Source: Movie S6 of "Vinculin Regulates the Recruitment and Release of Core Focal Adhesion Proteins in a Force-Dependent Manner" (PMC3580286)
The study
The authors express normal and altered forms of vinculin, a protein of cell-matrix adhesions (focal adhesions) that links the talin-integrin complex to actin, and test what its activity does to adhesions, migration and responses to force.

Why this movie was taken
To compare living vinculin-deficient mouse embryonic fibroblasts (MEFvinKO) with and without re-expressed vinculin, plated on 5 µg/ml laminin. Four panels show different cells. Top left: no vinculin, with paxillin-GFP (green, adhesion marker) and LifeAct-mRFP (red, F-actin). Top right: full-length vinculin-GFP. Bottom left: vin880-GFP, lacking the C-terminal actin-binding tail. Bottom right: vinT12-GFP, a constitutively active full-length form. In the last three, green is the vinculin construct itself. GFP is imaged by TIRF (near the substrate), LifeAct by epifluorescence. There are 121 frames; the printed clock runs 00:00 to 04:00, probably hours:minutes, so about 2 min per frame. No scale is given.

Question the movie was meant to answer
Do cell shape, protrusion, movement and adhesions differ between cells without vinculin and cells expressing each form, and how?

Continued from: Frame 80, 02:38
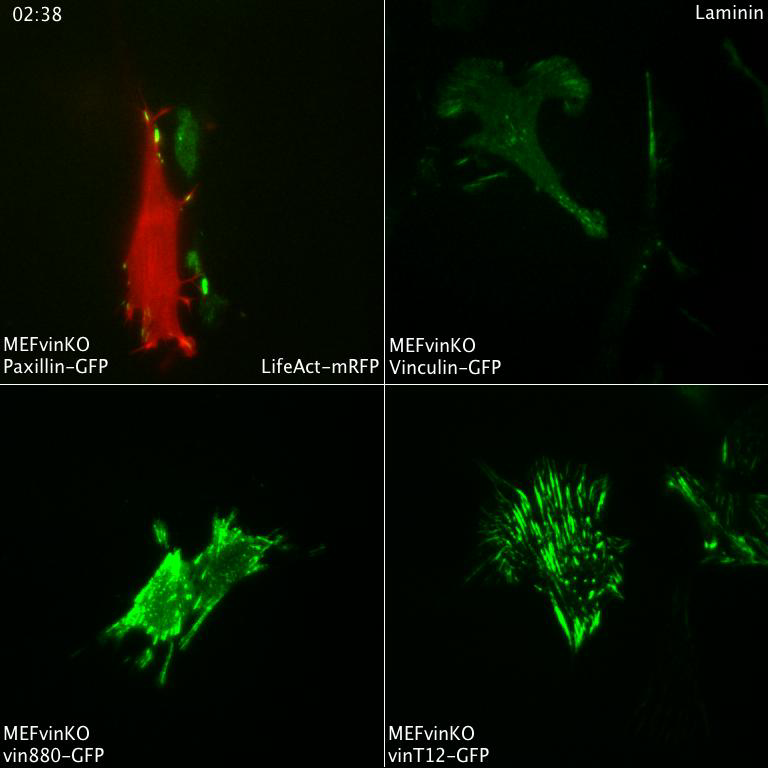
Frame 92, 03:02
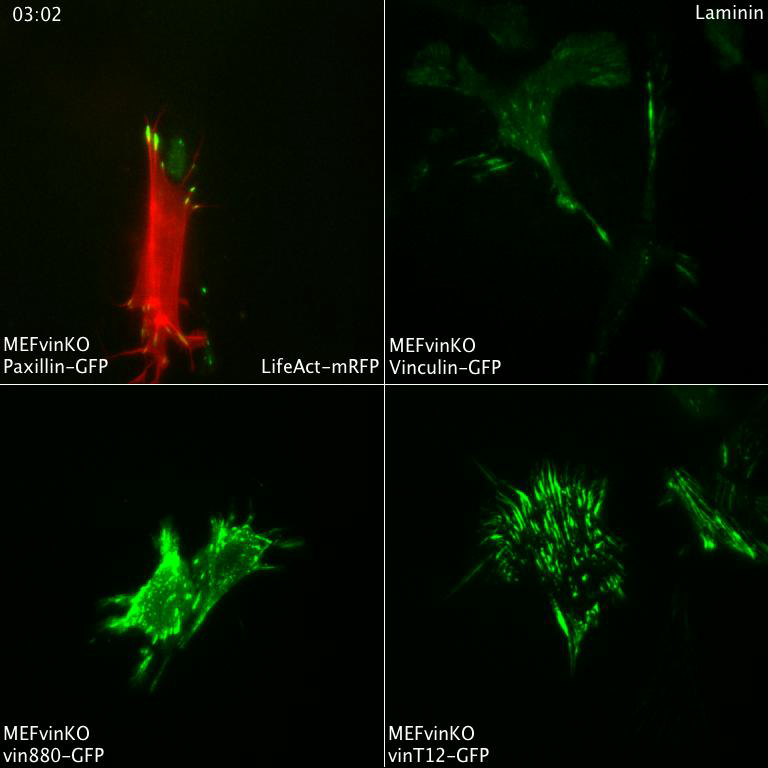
The vinculin cell pulls against its own tail. The rear pad first advances backward, lengthening the cell by roughly a quarter, until by about 02:48 it touches the dim, elongated cell behind it. It then narrows to a strand with elongated vinculin streaks at its tip by about 02:54, and the tip slides back toward the body by 03:02. So the pad was protruding at 02:38, and the new anchor is now probably loaded by contraction and slipping. The two front lobes spread apart behind radial adhesions. A dim cell arriving ahead brushes the left lobe around 02:48, and that lobe then splits, perhaps in response to contact. The neighbouring cell's streaks at the old lower hold brighten.

The vinculin-null spindle opens a LifeAct fan by 02:46, then collapses it into spikes and branches. At its opposite end two paxillin adhesions strengthen beneath a sharper actin bundle, so tension-bearing anchors can form without vinculin. The dim neighbour shrinks further.

The broad vin880 cell loses its second upper process, then re-extends one around 02:54–02:58, while its lower-left edge spreads and splits into fingers.

The vinT12 fan persists, but its base loses adhesions along one flank. A second vinT12 cell narrows onto long parallel adhesions, so active vinculin does not prevent reshaping.

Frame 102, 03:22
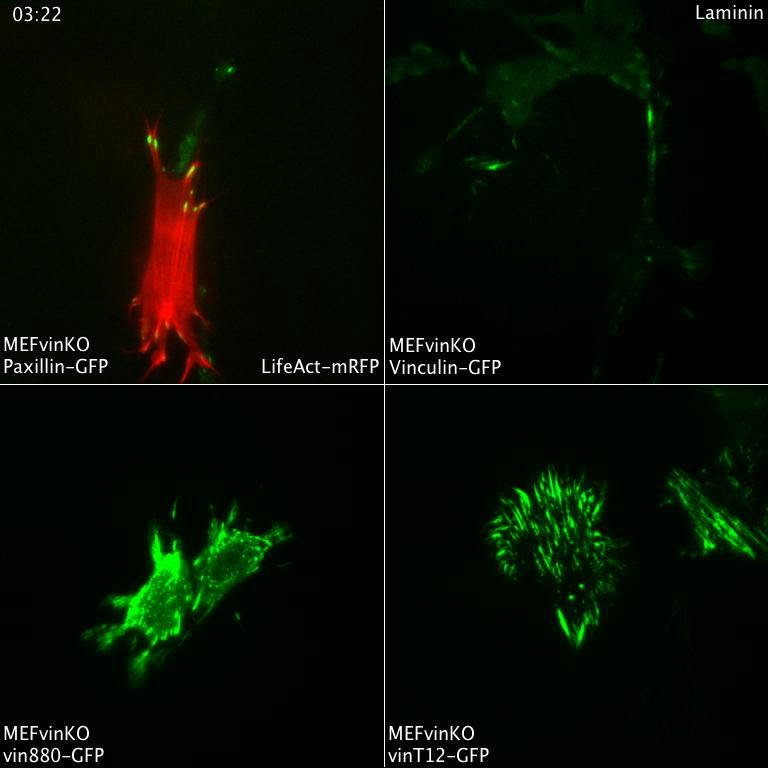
The vinculin cell lets go of its tail. The loaded rear adhesion still holds at 03:12, fades by 03:16 and is nearly gone at 03:18. The rear then rounds up behind a body that spreads into an arch reaching the cell beside it. The re-anchoring at 03:02 was therefore temporary; adhesion turnover or contraction probably broke it. Its left front lobe narrows onto a strand and parts from the body by about 03:12, just as a dimmer cell overlaps its front, so contact may be helping to redirect it. Some of the arch may belong to that cell.

The broad vin880 cell fans out its upper process by 03:08, but by 03:12 a gap opens at its base. The stranded tip adhesions shrink to a remnant while new spikes form beside it, so this outgrowth fails again.

The vinculin-null spindle strengthens paxillin at a second corner of its far end, and the edge bows inward between the two anchors, as expected under contraction. Its other end keeps branching. A separate paxillin patch touches down beyond the dim neighbour at 03:10 and condenses into bright adhesions; by 03:22 the neighbour sends a thin process toward it, so the patch may be the tip of a process held above the TIRF layer.

The vinT12 cell draws in its base tip to a few coarse adhesions and loses side spikes, while its fan holds.

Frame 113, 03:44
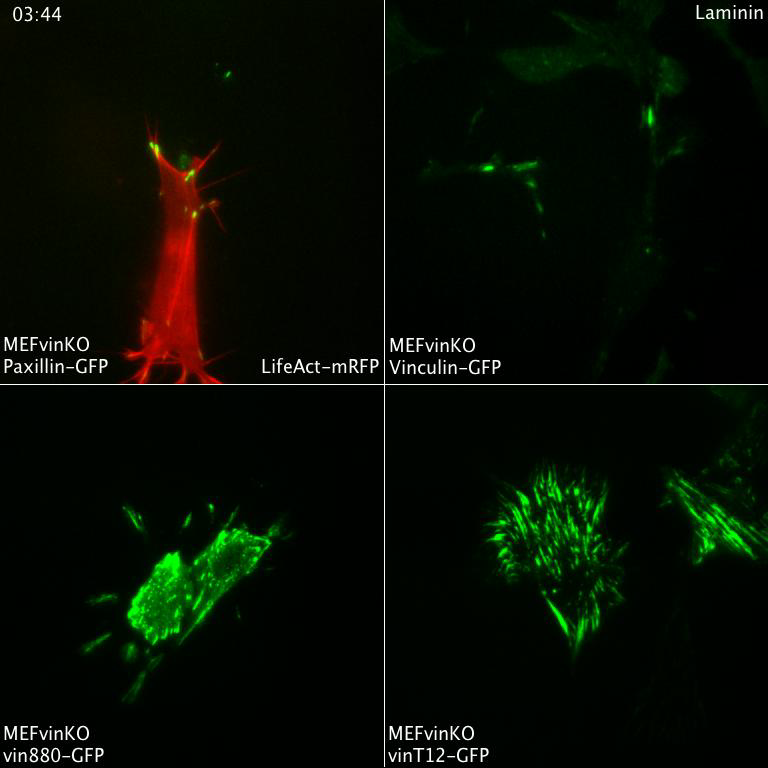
The broad vin880 cell loses its fingers on nearly every side. Two upper processes broaden until about 03:30, then lose vinculin-head signal at their bases by 03:36, leaving tip adhesions that shrink; fingers on the far side follow. The body compacts into an oval, probably because contraction lifts or retracts the processes faster than their tips disassemble. The stranded streaks still point at the body, so links above the TIRF layer may remain.

The vinculin cell, tail released, draws its trailing lobe into the body and stretches into a spindle between the cells on either side. Meanwhile the other, dimmer cell adds a second line of streaks at an angle to the first on the ground the vinculin cell gave up.

The vinculin-null spindle fills in its fork and shifts slightly toward that end; its opposite paxillin anchors hold as it narrows and sprouts actin spikes there. The neighbour's thin process fades.

The vinT12 base regrows long converging adhesions, so its draw-in was temporary.

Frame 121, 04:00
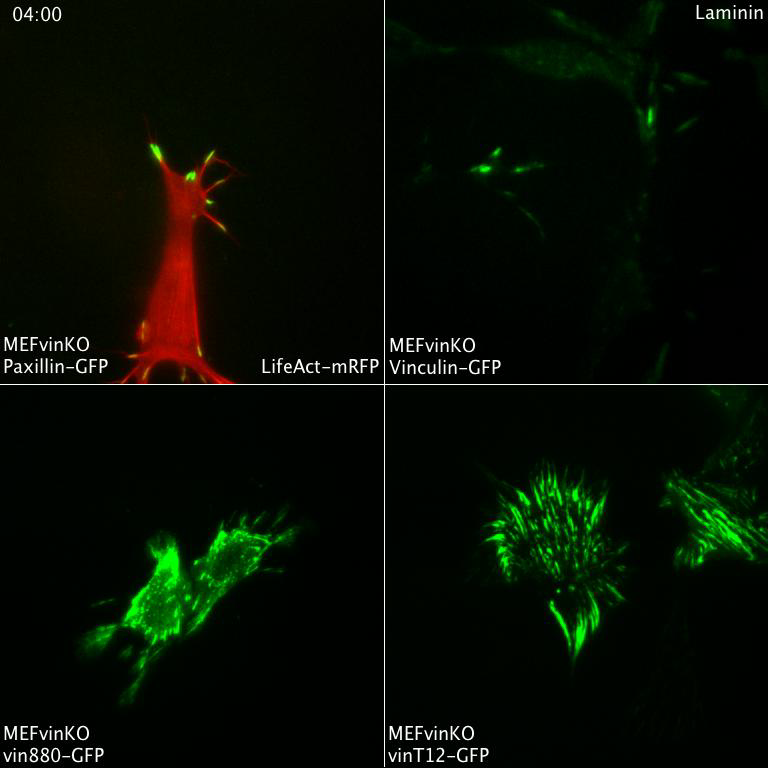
The compacted vin880 cell re-spreads instead of staying retracted. Its stranded upper tips disappear by about 03:52. The processes on its far side then rejoin the body and broaden, and from 03:58 a new adhesion-tipped process sprouts from its upper end. Its partner grows spikes too. Vinculin's head alone therefore permits repeated cycles of outgrowth and retraction.

The vinculin-null spindle pulls its ends taut. Its waist narrows, the edge of its broader end smooths into an inward arch, and at its narrower end paxillin strengthens and spreads along spikes that earlier had little. Weak anchorage is thus not fixed in this cell. Its dim neighbour's last spots fade.

The dimmer cell's streaks on the ground the vinculin cell left keep reorganising without it.

The vinT12 fan still holds and its base adhesions thicken; the second cell widens along one flank. Across the movie about 55% of the vinT12 adhesion area was still in place 30 minutes later, but the vin880 pair comes close (49%), against 16% in the full-length panel. Staying put therefore goes with an open talin-binding head, with or without the tail, though so few cells only suggest this.

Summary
Fibroblasts crawl by extending actin-rich protrusions, anchoring them through integrin adhesions, contracting against those anchors and releasing the rear. Vinculin can reinforce the talin-actin link. All four conditions formed adhesions and reshaped. The vinculin-null spindle repeatedly built and collapsed LifeAct-rich fans with little paxillin at their edges (01:04, 02:04). One branch recoiled around 01:48; the forked rear lost one arm between 02:14 and 02:18 and its last strand faded by about 02:40, as the body advanced toward the front. Stronger paxillin anchors took over at the new rear by 04:00. The vinculin cell put radial adhesions behind broad lobes, shifted between competing lobes until about 01:38, pushed its tail out until about 02:48, loaded it by 02:54, released it around 03:12–03:18 and ended as a spindle among other cells. The vin880 cells kept dividing broad fronts into fingers and withdrawing them while many adhesions stayed behind; they touched by 01:36 and thereafter travelled little. The vinT12 cell stayed in place for four hours with a dense fan of long adhesions, while its base shortened and regrew.

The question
The movie answers partly. Cells differed in shape and movement: spindle shape, spiky protrusions and few adhesions without vinculin; broad, adhesion-edged lobes and clear migration with it; repeated fingers with vin880; and a stationary cell with vinT12. Adhesion persistence sorted differently. Of the adhesion area, about 55% was still in place 30 minutes later with vinT12 and 49% with vin880, but 16% with full-length vinculin (25, 24 and 8% when the masks were displaced as a control); paxillin without vinculin gave 43% (control 14%). Both open forms bind talin and enlarge adhesions in other work [PMC3526775], so the head may set persistence while the tail affects how protrusions stay coupled to the body. Constitutively active vinculin is also known to impair polarity and directional migration [PMC4686655], fitting the stationary vinT12 cell. Lacking vinculin did not stop movement; null fibroblasts are reported to adhere less and migrate faster [PMC3526775]. The 00:00, 01:04, 02:38 and 04:00 frames show the differences best. The comparison is limited by one or two cells per condition, contacts with other cells, different adhesion markers, unlabelled actin in three panels, no scale and unknown expression levels; movement itself lowers the persistence score, so the forms cannot be strictly ranked.

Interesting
1. The vinculin-null cell strengthens paxillin at corners joined by inward-arching edges (03:02–04:00), suggesting that load-bearing adhesions can mature without vinculin, perhaps through talin. The strengthening is clear; the load is inferred. Traction force microscopy with myosin inhibition or talin depletion would test it.

2. The vin880 cells' processes lose signal at their bases while tip adhesions remain (02:20, 03:12, 03:36), and one abandoned tail, cut off by about 00:28, keeps signal past 02:10. The head may keep adhesions assembled after their actin link weakens, or a link may persist above the TIRF layer. The first is favoured by this study's drug movie, where vin880 adhesions stay in place after cytochalasin D makes the actin withdraw, and by reports that tail-less vinculin does not follow retrograde actin flow [PMC3526775]. I am fairly sure of the gaps, less of the cause. A membrane marker and LifeAct, with alternating TIRF and epifluorescence, would separate these.

3. The vinculin cell's upper lobe narrows onto a stalk and fails while its lower fans broaden (01:04–01:38), suggesting lobes compete for limited protrusive resources or through membrane tension. Confidence is moderate, because lobes sometimes grew together. Photoactivating Rac in one lobe, while measuring the others and membrane tension, would test it.

